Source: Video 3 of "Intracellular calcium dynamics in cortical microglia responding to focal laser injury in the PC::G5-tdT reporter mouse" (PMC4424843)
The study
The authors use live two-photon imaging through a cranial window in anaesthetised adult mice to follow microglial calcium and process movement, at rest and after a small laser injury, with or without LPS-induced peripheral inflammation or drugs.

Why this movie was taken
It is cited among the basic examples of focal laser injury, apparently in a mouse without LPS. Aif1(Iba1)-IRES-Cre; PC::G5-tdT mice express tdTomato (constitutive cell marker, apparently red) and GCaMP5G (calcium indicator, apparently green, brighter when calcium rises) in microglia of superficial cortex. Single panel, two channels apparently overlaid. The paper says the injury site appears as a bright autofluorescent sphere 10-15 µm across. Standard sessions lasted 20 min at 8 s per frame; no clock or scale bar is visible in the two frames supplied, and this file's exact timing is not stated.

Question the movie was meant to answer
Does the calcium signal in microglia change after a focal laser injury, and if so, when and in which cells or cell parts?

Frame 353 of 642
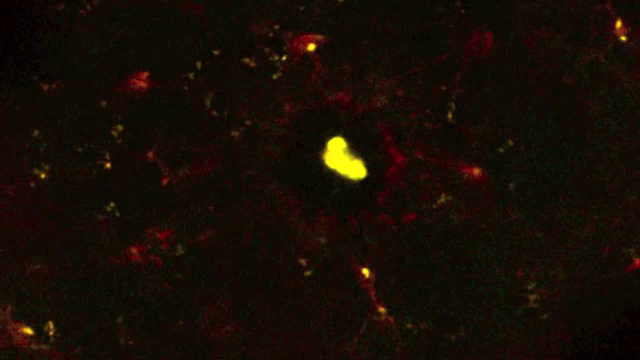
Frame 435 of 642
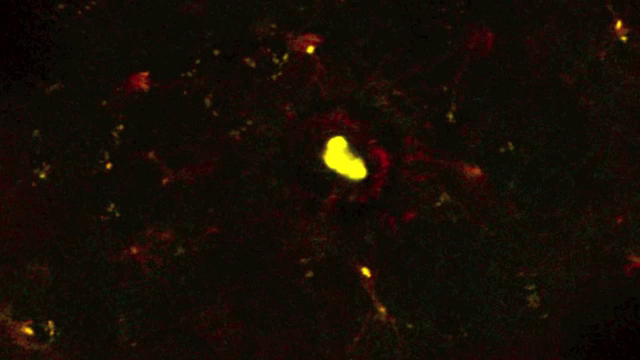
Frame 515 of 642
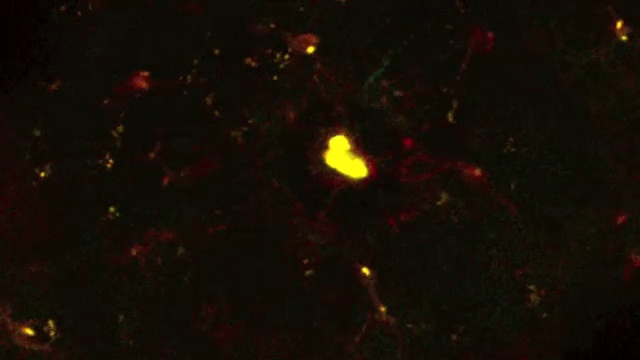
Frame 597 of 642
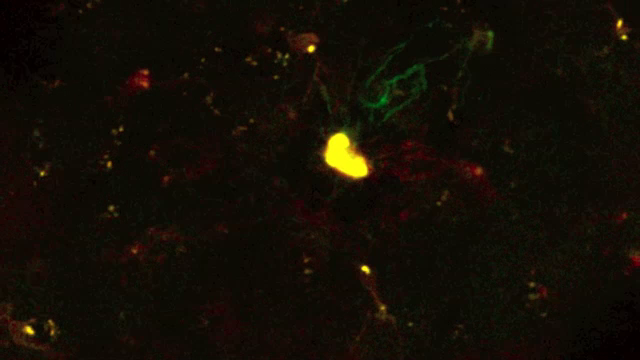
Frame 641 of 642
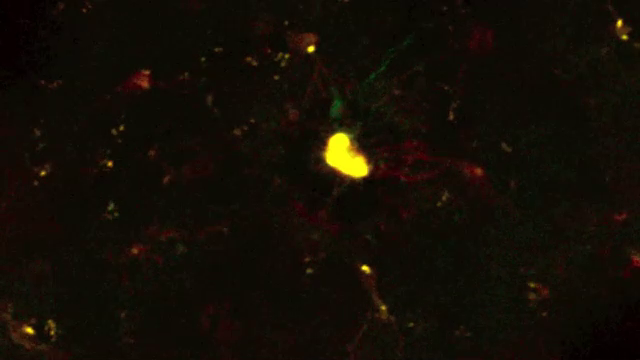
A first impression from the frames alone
Calcium activity changes character after tips reach the core: short somatic transients give way to a long response centred on processes. Seen: before about frame 476, most GCaMP5G events are brief and include a soma, with one longer branch event in the edge cell. The rim reaches the core near 476-515. A thread then brightens at 515 and is still visible at 641, and a looping network lights up near 597 and fades by about 622-641. These are the largest and longest calcium events in the movie. Inference: contact with the wound, a change in released ligand (for example ADP falling and UDP rising), or the start of debris handling switches the calcium mode. Purinergic calcium signalling in microglia is established; a switch timed to contact is a hypothesis from one wound and one arbor.

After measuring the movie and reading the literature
Late calcium flare in microglia reaching a wound
After the ring of microglial tips closes on a laser wound, one neighbouring cell shows the movie's largest and longest calcium signal, an event the authors already plot; earlier signals in this movie were mostly brief and included cell bodies, but a switch caused by contact is not shown and one comparable wound does not repeat it.

The claim needs three tests. Contact of the responding arbor's own tips could not be tracked, because its red signal is too faint. Drug or sham data after closure do not exist here. The third, repetition at a comparable wound, came out against it: in Video2, 0 of 3 late events last more than 22 s, and the largest includes a soma. A contact-triggered switch of calcium mode is therefore not supported.

Microglia around a laser burn send processes inward until a ring of tips closes on the core, here at frames 429-473 depending on the sector. In one cell to the upper right, a long branch steps up at frame 515 and stays raised to the end, at least 239 s. A looping network follows at 593 for about 34 s. Red does not rise, so this is not a focus shift. The branch lags closure of its neighbouring sectors by about 80-145 s.

The reader's picture of the early phase is largely right, and my first version was wrong. Seven of ten early events involve a soma, in three of five somata measured, and nine of ten last about 22 s or less. The exception, 49 s in an edge-cell branch, shows that longer process events also occur before contact. Afterwards, three of seven events exceed 30 s. That contrast is suggestive, not significant (p about 0.16, few cells). One upper cell shows it directly: a 19 s soma-plus-process event before closure, a 49 s process event with a silent soma after. Against a change of mode, the soma of the main late cell fires three times, and its arbor was silent earlier.

Other data weaken generality. Video5 closes without comparable calcium. Video7 shows four late process-tree bouts, but under LPS and bicuculline and with brain movement. Supplementary Figure 3 shows the opposite order in other wounds: a brief process event at 4 min and brief somatic events at 17-18 min.

The source paper already holds the event. Figure 2C outlines this cell and plots its two-step trace, and the text offers local diffusible factor or direct contact as triggers of process transients beside the lesion. Left over is a plateau in one branch, well above the reported 25 s mean, truncated by the end of recording.

Seen: a real, late, process-led response in one cell, after mostly brief soma-including events elsewhere. Untested: contact, ligand, receptor and debris uptake. To settle it, follow each arbor's own tips to contact at many naive wounds that close at different times.

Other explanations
1. Contact or closeness to the lesion triggers the late response in this 1 cell (about 0.4; compatible with the above). FOR: onset 80-145 s after sector closure; 3 cells around the core show late process events; authors report 110 of 182 (60.4%) in close apposition and name diffusible factor or contact. AGAINST: the lag; Video5 closes silently; most of the ring touches without response.

2. True contact-triggered switch of calcium mode (ADP to UDP, debris uptake) (about 0.1). FOR: the before/after mix here and the upper cell (n = 1 of 1 cell assessable on both sides). AGAINST: not significant (p about 0.16); soma fires 3 times in the main late cell; its arbor was silent before, so it had no earlier mode; 0 of 3 long events in Video2; Supplementary Figure 3 order reversed; the 49 s edge-branch event came before contact. No ligand or uptake readout.

3. Elapsed time or accumulated light (about 0.25). FOR: Video2's late events also fall at 17-19 min, though its ring closed by about frames 380-420. AGAINST: Fig 3E transients spread over 20 min.

4. Focus drift, bleed-through or bleaching (below 0.05). AGAINST: step onset, red flat.

5. Non-microglial cell (below 0.05): 17 of 644 labelled cells lacked Iba1.

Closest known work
PMC4424843 (opened; nearest): same cell, same plot, same contact-or-diffusible-factor idea. Left as new: only the separate at-least-239 s plateau in one branch, and one upper cell with different events before and after closure.

PMC5713335 (opened in part): review of the same system; over 80% of injury transients in processes; no mode switch in the passages read.

PMC7402678 (opened in part): awake mice; process calcium associated with extending processes; no contact-timed laser test in the passages read.

PMC12772526 (opened in part): localized and propagating events, propagating ones longer; healthy brain, no wound.

PMC6386999 (opened in part): UDP-evoked calcium and ATP-evoked convergence studied separately.

PMC10791787 (abstract only): spontaneous transients about 5 times more frequent in processes than somata in slices.

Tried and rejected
- Withdrawn: my earlier statement that early events were mostly on processes. Soma ROIs and red anatomy show the lower 'stalk' is an elongated soma, and the upper and edge somata also fire.
- Withdrawn: Video2 process event of 64 s; it is 15 s at half-height. Red rises with green in Video2, so crosstalk or motion is possible there.
- Near-core signal 555-641 ramps with red (66 to 75): treated as core glow, not calcium.
- Left spot at 481-489 and right-cell specks: speck motion or unclassified, not counted.
- First detector swamped by moving specks; green-minus-red threshold unusable in Video2 and Video4.
- Arbor-sector 20-40 degrees gave no red arrival, so own-tip contact is unmeasured.
- No contact-timed calcium switch found in the searches. Video6 and Video8 not opened (five-movie limit).

